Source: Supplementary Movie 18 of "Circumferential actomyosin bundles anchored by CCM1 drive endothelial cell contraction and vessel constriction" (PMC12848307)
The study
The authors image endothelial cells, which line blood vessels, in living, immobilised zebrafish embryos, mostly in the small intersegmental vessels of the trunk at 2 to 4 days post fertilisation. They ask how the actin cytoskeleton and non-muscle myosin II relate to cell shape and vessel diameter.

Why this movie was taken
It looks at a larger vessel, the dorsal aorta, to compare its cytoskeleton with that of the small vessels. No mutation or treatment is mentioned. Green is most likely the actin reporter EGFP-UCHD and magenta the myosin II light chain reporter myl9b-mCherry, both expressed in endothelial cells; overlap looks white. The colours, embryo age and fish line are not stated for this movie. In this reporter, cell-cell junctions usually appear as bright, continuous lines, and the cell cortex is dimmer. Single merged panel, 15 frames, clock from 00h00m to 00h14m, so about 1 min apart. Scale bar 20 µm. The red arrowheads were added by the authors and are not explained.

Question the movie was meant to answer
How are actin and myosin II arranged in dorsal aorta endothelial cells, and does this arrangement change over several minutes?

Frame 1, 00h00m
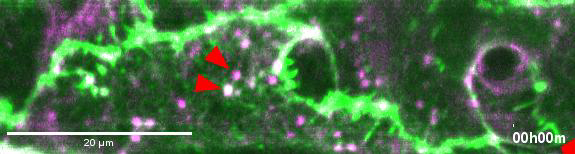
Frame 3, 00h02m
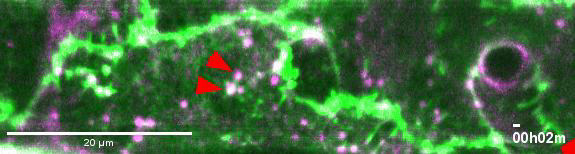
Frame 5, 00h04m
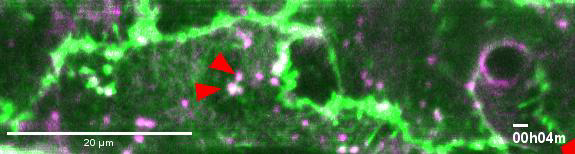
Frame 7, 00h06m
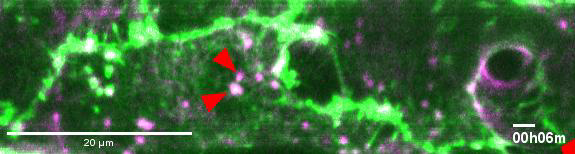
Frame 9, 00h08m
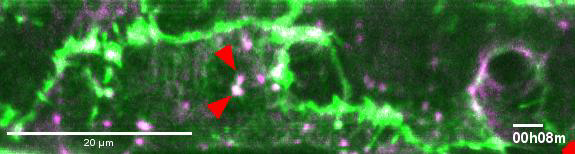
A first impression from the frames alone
A junction changes from an outward arch to an inward bowl within about 12 minutes. Seen: the border starts bowed toward the upper neighbour, flattens by more than 1 µm, then dips into the lower cell along its left half. The branch at its right end becomes a sharper vertex, so the upper neighbour looks like a bowl bulging into the cell below. Known: in cell sheets, border curvature reflects the balance of line tension and of pressure or cortical tension on the two sides. Inference: a change of sign suggests that this balance reversed, rather than the border only becoming tighter, which would straighten it and stop. Surface streaks, cluster merging and loss of diffuse myosin above the border occur in the same interval and may belong to the same event. A changing optical section through a curved vessel wall could also alter the apparent border.

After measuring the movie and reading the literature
An aortic cell border sags within minutes
In one film, one border between two cells of the zebrafish main artery moved by more than a micrometre and sagged further into the cell below within 14 minutes, but it was S-shaped from the start, tissue around it moved too, and moving, remodelling borders are already known in this vessel.

The deciding tests come first because they are missing: no depth data, no border cutting, no flow record, and the upper cell is cropped. What follows describes one border in one film; its cause is untested.

The film shows part of the dorsal aorta wall at 2 dpf, with endothelial actin in green and myosin light chain in magenta (Supplementary Fig. 8c). The first reader saw a border turn from an outward arch into an inward bowl and inferred that the force balance across it had reversed.

The movement is real. Traced in 15 of 15 frames, the middle of the border sinks 1.1-1.7 µm while its left vertex stays, fastest between frames 8 and 13. It becomes more bowl-like for 80 of 80 choices of end points.

The inversion is much weaker. The border began as an S, its left part already dipping into the lower cell and its right part arched. The sign of the mean bow changes for 38 of 80 end-point choices; for 37 it is a bowl throughout. Local curvature changes sign in 1 of 12 windows, where an arch becomes almost straight. The right end sinks and the chord turns by 7 degrees; many landmarks on the right sink too, though two near the centre do not. A linear warp leaves 0.6-1.6 µm of border motion unexplained. The junction thins mostly from its upper side.

A reversed force balance is therefore not needed. The best reading is a junction remodelling in a deforming wall. A second is a slackening border. Its myosin falls in 3 of 3 segments to about half by frames 7-9, while 4 of 5 control segments hold; the fifth falls as early, and by raw intensity the final levels overlap one control. Border actin largely stays. Movie-wide red fading and a sample of one keep this tentative, and wall tilt cannot be excluded.

The one other aortic film shows borders lobing within minutes, though no sign change was tested there. The source paper uses this film for converging asters; none of the material read reports this border, and its authors state that junctions were not investigated. The nearest known work is PMC6119192: junction-based lamellipodia moving junctions forward and back in the 2 dpf aorta with this reporter. This is a new instance of that known kind. What is left is the early loss of border myosin, to be tested in unprojected two-colour stacks over many borders.

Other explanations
1. Lower line tension lets the existing bow deepen (about 22%; may coexist). For: myosin contrast falls in 3 of 3 segments of this border to 0.42-0.55 by frames 7-9, before or at the start of the fastest motion, whereas 4 of 5 usable control junction segments are at 0.91-1.69; border end values 0.18-0.32, controls 0.49-2.4. Border actin 0.72-1.04. Against: the fifth control (lower junction B) also falls to 0.55; by raw intensity border ends (0.39-0.48) overlap one control (left junction, 0.49); the red channel declines movie-wide by about 31%; n = 1 border; myosin is not tension.

2. Reversal of pressure or cortical-tension balance, the first reader's reading (about 5%). For: mean curvature changes sign with some end points (38/80) and one middle window goes from arched to straight. Against: 37/80 give no sign change because it is a bowl throughout; 11/12 windows do not meet the sign-change criterion; curvature cannot separate pressure from line tension or moving ends.

3. Focus, tilt or curved-wall projection (about 13%). For: a single projected view, broad non-uniform motion, ring aperture changing. Against: smooth progression, left vertex steady, excess over a linear warp. Not excludable without z data.

4. Stage drift, tracing noise or bleaching as the whole cause: rejected (noise 0.03 µm; green mean falls 8%).

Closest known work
Nearest, opened by passages: PMC6119192, junction-based lamellipodia in the 2 dpf dorsal aorta with the same EGFP-UCHD line; junctions move forward and back in kymographs; median protrusion duration 6 min, measured in the DLAV. Same: vessel, stage, reporter, minutes scale, broad moving actin-rich junctions. Left as new: a bow measured against the chord, and myosin on the border falling while actin stays; one border only.
PMC3254656 (opened by passages): a C. elegans two-cell contact goes from flat to curved by an actomyosin-dependent pressure difference, tested there by fusion and interference. Differs: organism; here nothing mechanical was tested.
PMC6105311 (opened by passages): oscillatory contraction (about 40 min) and pushing by a neighbour during blood stem cell emergence in the aorta. Differs: emerging cells, slower.
PMC8085226 (opened by passages): whole-aorta mechanics, not single borders.
PMC11564304 (search abstract; passage search found no match) and PMC11392406 (abstract only): related, not this event.

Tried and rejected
Earlier statement that no part of the border changes sign: narrowed after the window test (1 of 12 does).
First scale (0.192 µm/px) replaced. Puncta detection crashed after four blobs, one jumping to a wrong target; replaced by patch tracking. Edges in a check were cut to a 6-px window; redone in a check.
Control traces not used: 'lower right jn' (negative background) and 'hole right wall' (path jumps); 'upper left branch' (negative background) in a check. Peak myosin values (puncta 0.9, ring 1.0, hub 1.0) are a different measure and not used as the main control.
One-event claim: streaks below the border are strongest at frames 3-10 and weakest at 11-12, overlapping the motion, but one episode cannot show a link. Diffuse myosin above the border (x=160-210) falls 35 to 19 against a frame median of 52 to 32: mostly not local.
Movie 16 lobes: maximum depth 1.24 to 2.46 µm (frames 19-29) and 0.9 to 1.64 µm (17-29, peak 1.85), but not monotonic, already bowed at the first measured frame, and with hand-set ends.

